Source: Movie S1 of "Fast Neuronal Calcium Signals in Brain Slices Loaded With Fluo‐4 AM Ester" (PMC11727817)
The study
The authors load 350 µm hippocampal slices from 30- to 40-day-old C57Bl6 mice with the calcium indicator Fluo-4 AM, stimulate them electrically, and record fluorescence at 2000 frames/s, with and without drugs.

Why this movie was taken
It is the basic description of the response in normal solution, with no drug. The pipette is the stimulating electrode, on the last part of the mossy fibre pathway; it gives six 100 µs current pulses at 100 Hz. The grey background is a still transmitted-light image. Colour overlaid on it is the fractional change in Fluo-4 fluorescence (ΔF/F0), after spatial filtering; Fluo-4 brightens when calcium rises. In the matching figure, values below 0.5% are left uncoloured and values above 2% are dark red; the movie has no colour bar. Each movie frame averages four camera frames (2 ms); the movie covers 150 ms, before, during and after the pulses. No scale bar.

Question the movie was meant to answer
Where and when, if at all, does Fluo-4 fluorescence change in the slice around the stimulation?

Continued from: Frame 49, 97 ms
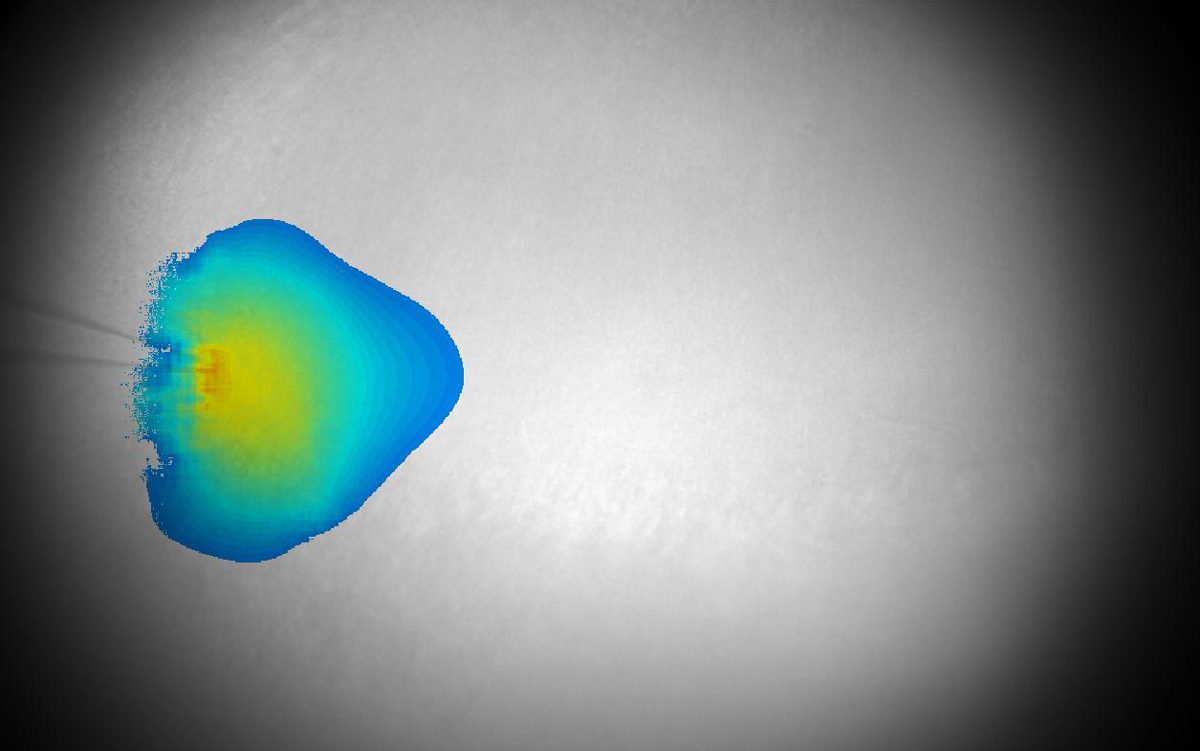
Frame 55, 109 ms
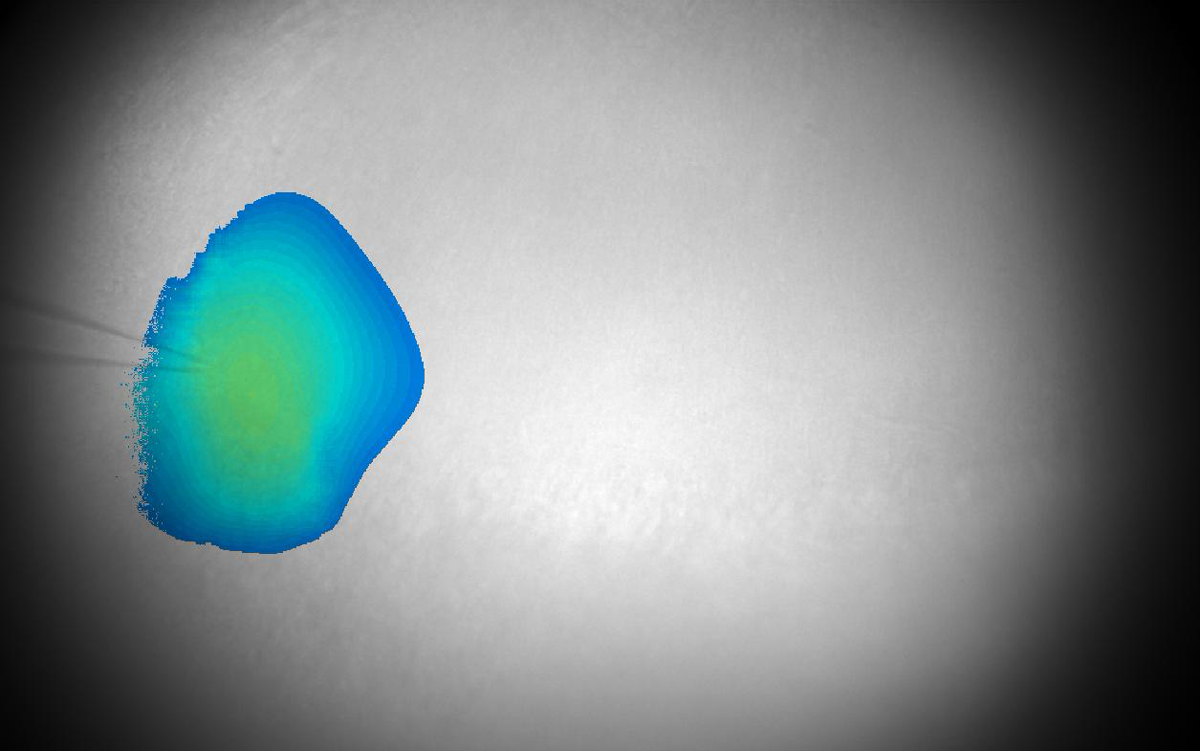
Calcium clearance is now clearly outpacing entry around the electrode. Fluo-4 fluorescence ahead of the tip is lower in every frame from 99 ms onward than at 97 ms: it sits near 1.0% from 99 to 107 ms and is about 0.95% at 109 ms, roughly a third of the way up the display range. Sustained loss with no new 10 ms step strengthens the case that the train has ended. Cells are probably binding calcium to buffers and pumping it out or into stores, while calcium held by Fluo-4 itself slows the visible fall.

The decline is uneven: it drops within 2 ms at 99 ms, nearly holds until 107 ms, then drops again. The first drop is too abrupt for clearance alone, so the 97 ms rise was probably mostly noise, not late CA3 firing.

The forward lobe keeps its reach until 107 ms and shortens only at 109 ms. Weakly loaded tissue would cross below threshold first, but one frame can't show that the lobe clears faster. The side site stays below threshold throughout, as a rise of only about 0.5–0.6% would once the whole response declined.

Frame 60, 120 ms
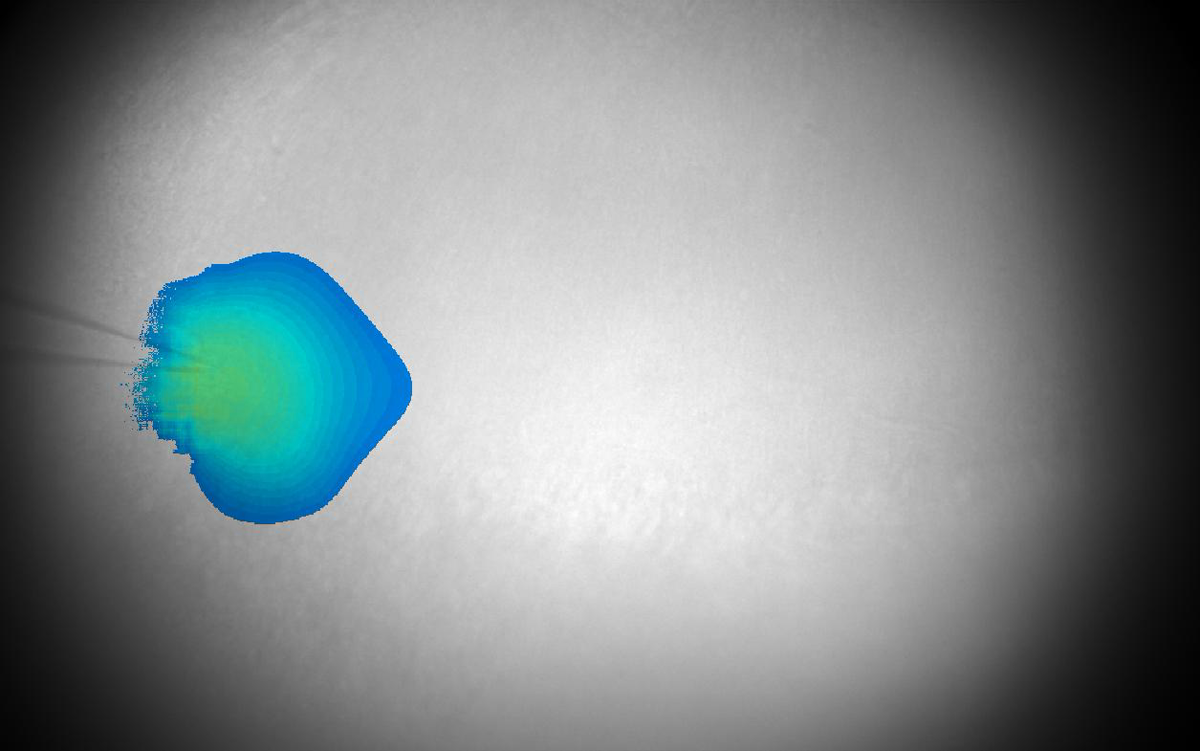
Calcium clearance continues around the electrode, with no new pulse-like step to interrupt it. Fluo-4 fluorescence near the tip stays around 0.95% until 116 ms, then falls to about 0.85% at 118 and 120 ms, and the moderately responding tissue contracts towards the tip. Calcium still bound to buffers, including Fluo-4 itself, probably feeds the pumps and exchangers slowly. In other work, single spikes leave mossy fibre boutons with calcium that decays over hundreds of milliseconds (PMC7685170), but these frames can't assign what remains to boutons.

The responding area loses more from its flanks than from the front. A similar fractional decay everywhere would push weakly loaded tissue below threshold first, so the flanks needn't clear calcium faster, and part of the 109 ms flank extension was probably noise. The forward lobe regains only a little of its reach by 111 ms and draws back again at 118 and 120 ms, so the shortening at 109 ms was mostly a real decline of weakly loaded tissue.

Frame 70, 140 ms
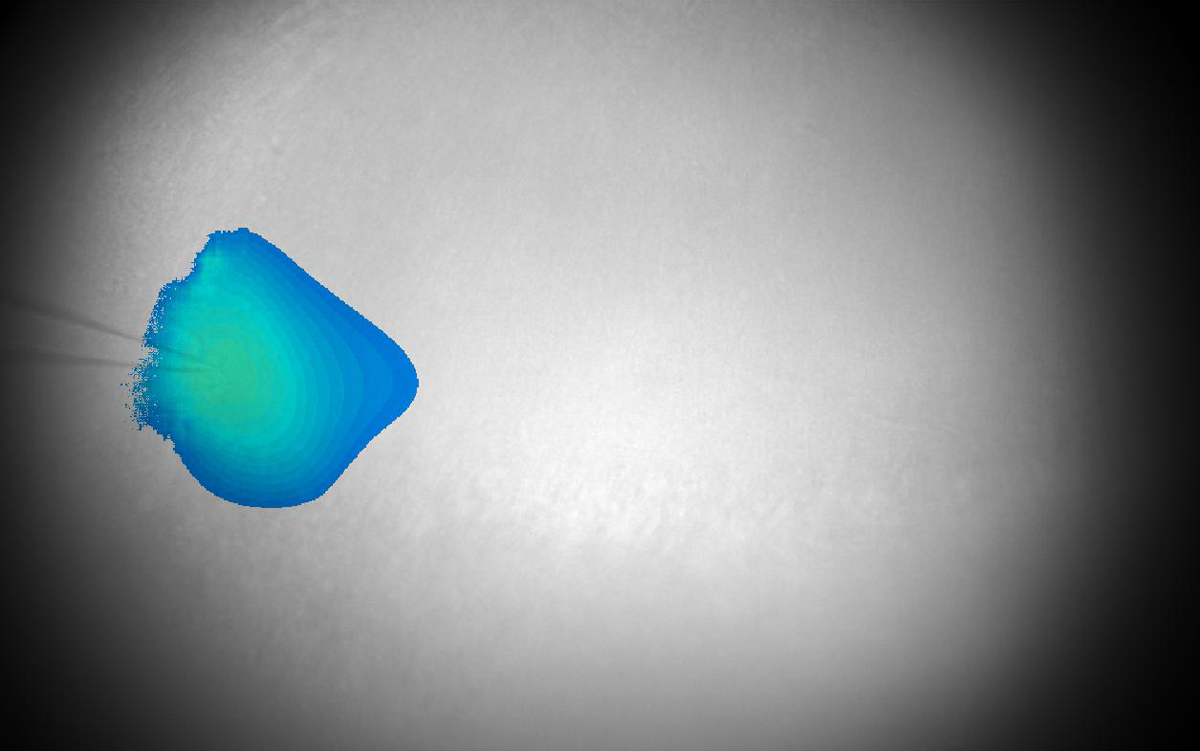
Calcium clearance is still winning around the electrode, but slowly: through the flicker, Fluo-4 fluorescence near the tip drifts from about 0.85% to between 0.75 and 0.8% by 140 ms. The dip at 136 and 138 ms and its partial recovery are too brief to be clearance followed by new entry, so they are probably noise. Much of the response remains nearly 60 ms after the last clear step. Pumps and exchangers must probably draw down calcium held by buffers, including Fluo-4, which slows the return to baseline.

The forward lobe reaches less far at 132–138 ms than at 122–124 ms, as expected if weakly loaded tissue is falling below threshold. At 140 ms it abruptly ends as far out as at 120 ms, with a narrow point; calcium can't have re-entered that tissue without a stimulus that shows near the tip, so this single extension is probably noise. The flanks widen and retreat without a steady trend. No separate site appears, so late spread beyond the local response remains unsupported.

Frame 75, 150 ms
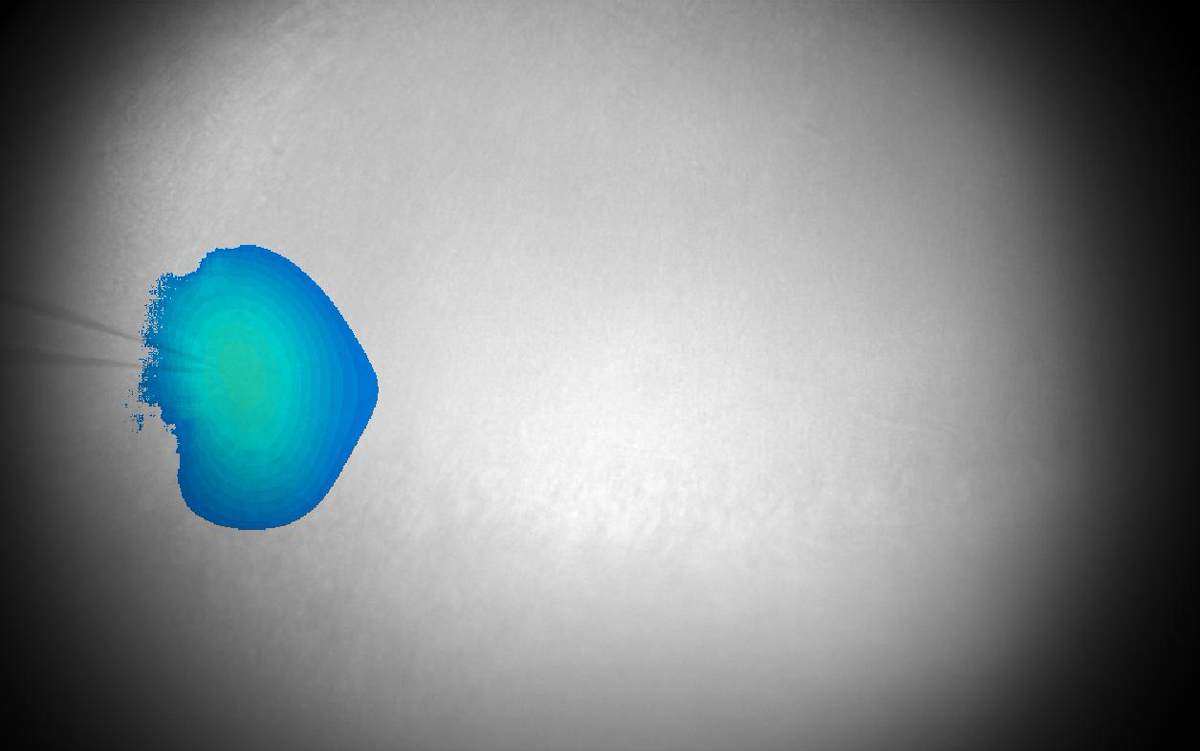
The cells around the electrode are still clearing calcium, and the movie ends well before they return to rest. Through flicker that dips at 144 and 148 ms, Fluo-4 fluorescence near the tip averages about 0.75%, some 60% of its peak, almost 70 ms after the last clear step. From 99 ms the fall fits a time constant of roughly 150 ms. Slow extrusion and calcium held by buffers and the dye probably set this pace; in other work, mossy fibre boutons loaded with a different dye cleared calcium still more slowly, over about 490 ms (PMC7685170).

The forward lobe draws back at 142 ms and stays shorter in all five frames, so weakly loaded tissue there is probably falling below threshold, although the flanks show no consistent contraction.

Across the movie, the strong response is local: calcium rises in roughly 10 ms steps around the tip, then declines slowly. That fits repeated entry into directly excited axons, boutons and perhaps CA3 cells. In a similar preparation, with another dye, calcium signals at the tip were unaffected by blocking glutamate receptors but were abolished by blocking spikes (PMC13167447). Here, without a drug, the synaptic share can't be separated.

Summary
At rest, the slice shows no Fluo-4 change above threshold (0 ms). By 41 ms, calcium is rising just ahead of the electrode tip. The current probably fires mossy fibres, other axons and perhaps CA3 cells nearby, whose spikes open voltage-gated calcium channels. Calcium then builds up in steps near 53, 61, 71 and 81 ms, because clearance can't keep up between pulses. A companion movie with a stronger response steps at about 32, 41, 51–53, 61–63, 71 and 81 ms, so the first of six pulses was probably too weak to show here and 81 ms was the last. Fluo-4 fluorescence beside the tip peaks near 1.2% at 83–87 ms, slips to about 1.1% by 95 ms, rises briefly at 97 ms, then falls to about 0.95% by 109 ms and 0.75% by 150 ms, while the responding area shrinks. Slow extrusion, buffers and the dye itself probably slow this return, which is incomplete when the movie ends.

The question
Yes: fluorescence rises around the electrode tip, strongest just ahead of it, and falls off with distance. The movie answers this clearly for the local response. It is absent at 0 ms, present by 41 ms, larger at 73 ms, near its peak at 83–87 ms, and weaker and smaller but still present at 150 ms. At its widest it covers about 15% of the imaged field. Both companion movies, of other slices or conditions I couldn't identify, spread over about half the field, so this method can show wide spread when it happens.

The answer is only partial for outlying tissue and exact timing. A site ahead and to one side crosses threshold at 71, 75 and 83–95 ms but never exceeds about 0.65%, and most of the slice stays below 0.5%, which doesn't prove silence there. Pulses aren't marked, distances lack a scale, and the cells responsible can't be identified.

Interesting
First, calcium entry looks pulse-locked, with steps 8–10 ms apart. In this movie alone the steps barely exceed the flicker, but the companion's steps are clear and fall at matching times, so I'm fairly confident. Unfiltered traces aligned to a stimulus marker, with pulse number and frequency varied, would test it.

Second, a weak side site returns to the same place in nine of the 13 frames from 71 to 95 ms, late in the train and just after it, and in none of the 20 frames before the response or the 27 after. A small real calcium rise hovering near threshold explains this better than noise; my confidence is moderate. It could be CA3 axons and their boutons, or dendrites in CA3 or CA1 driven by facilitating synapses. In a similar preparation, calcium signals away from the tip were only partly blocked by glutamate receptor antagonists (PMC13167447). Averaged trials with those antagonists, and DCG-IV to suppress mossy fibre release, would separate these.

Third, about 60% of the peak signal outlasts the last clear step by almost 70 ms. The slow decline is clear; its cause isn't. Slow extrusion, residual bouton calcium and dye buffering could each contribute. A lower-affinity indicator, less dye and bouton-targeted calcium imaging would help separate them.

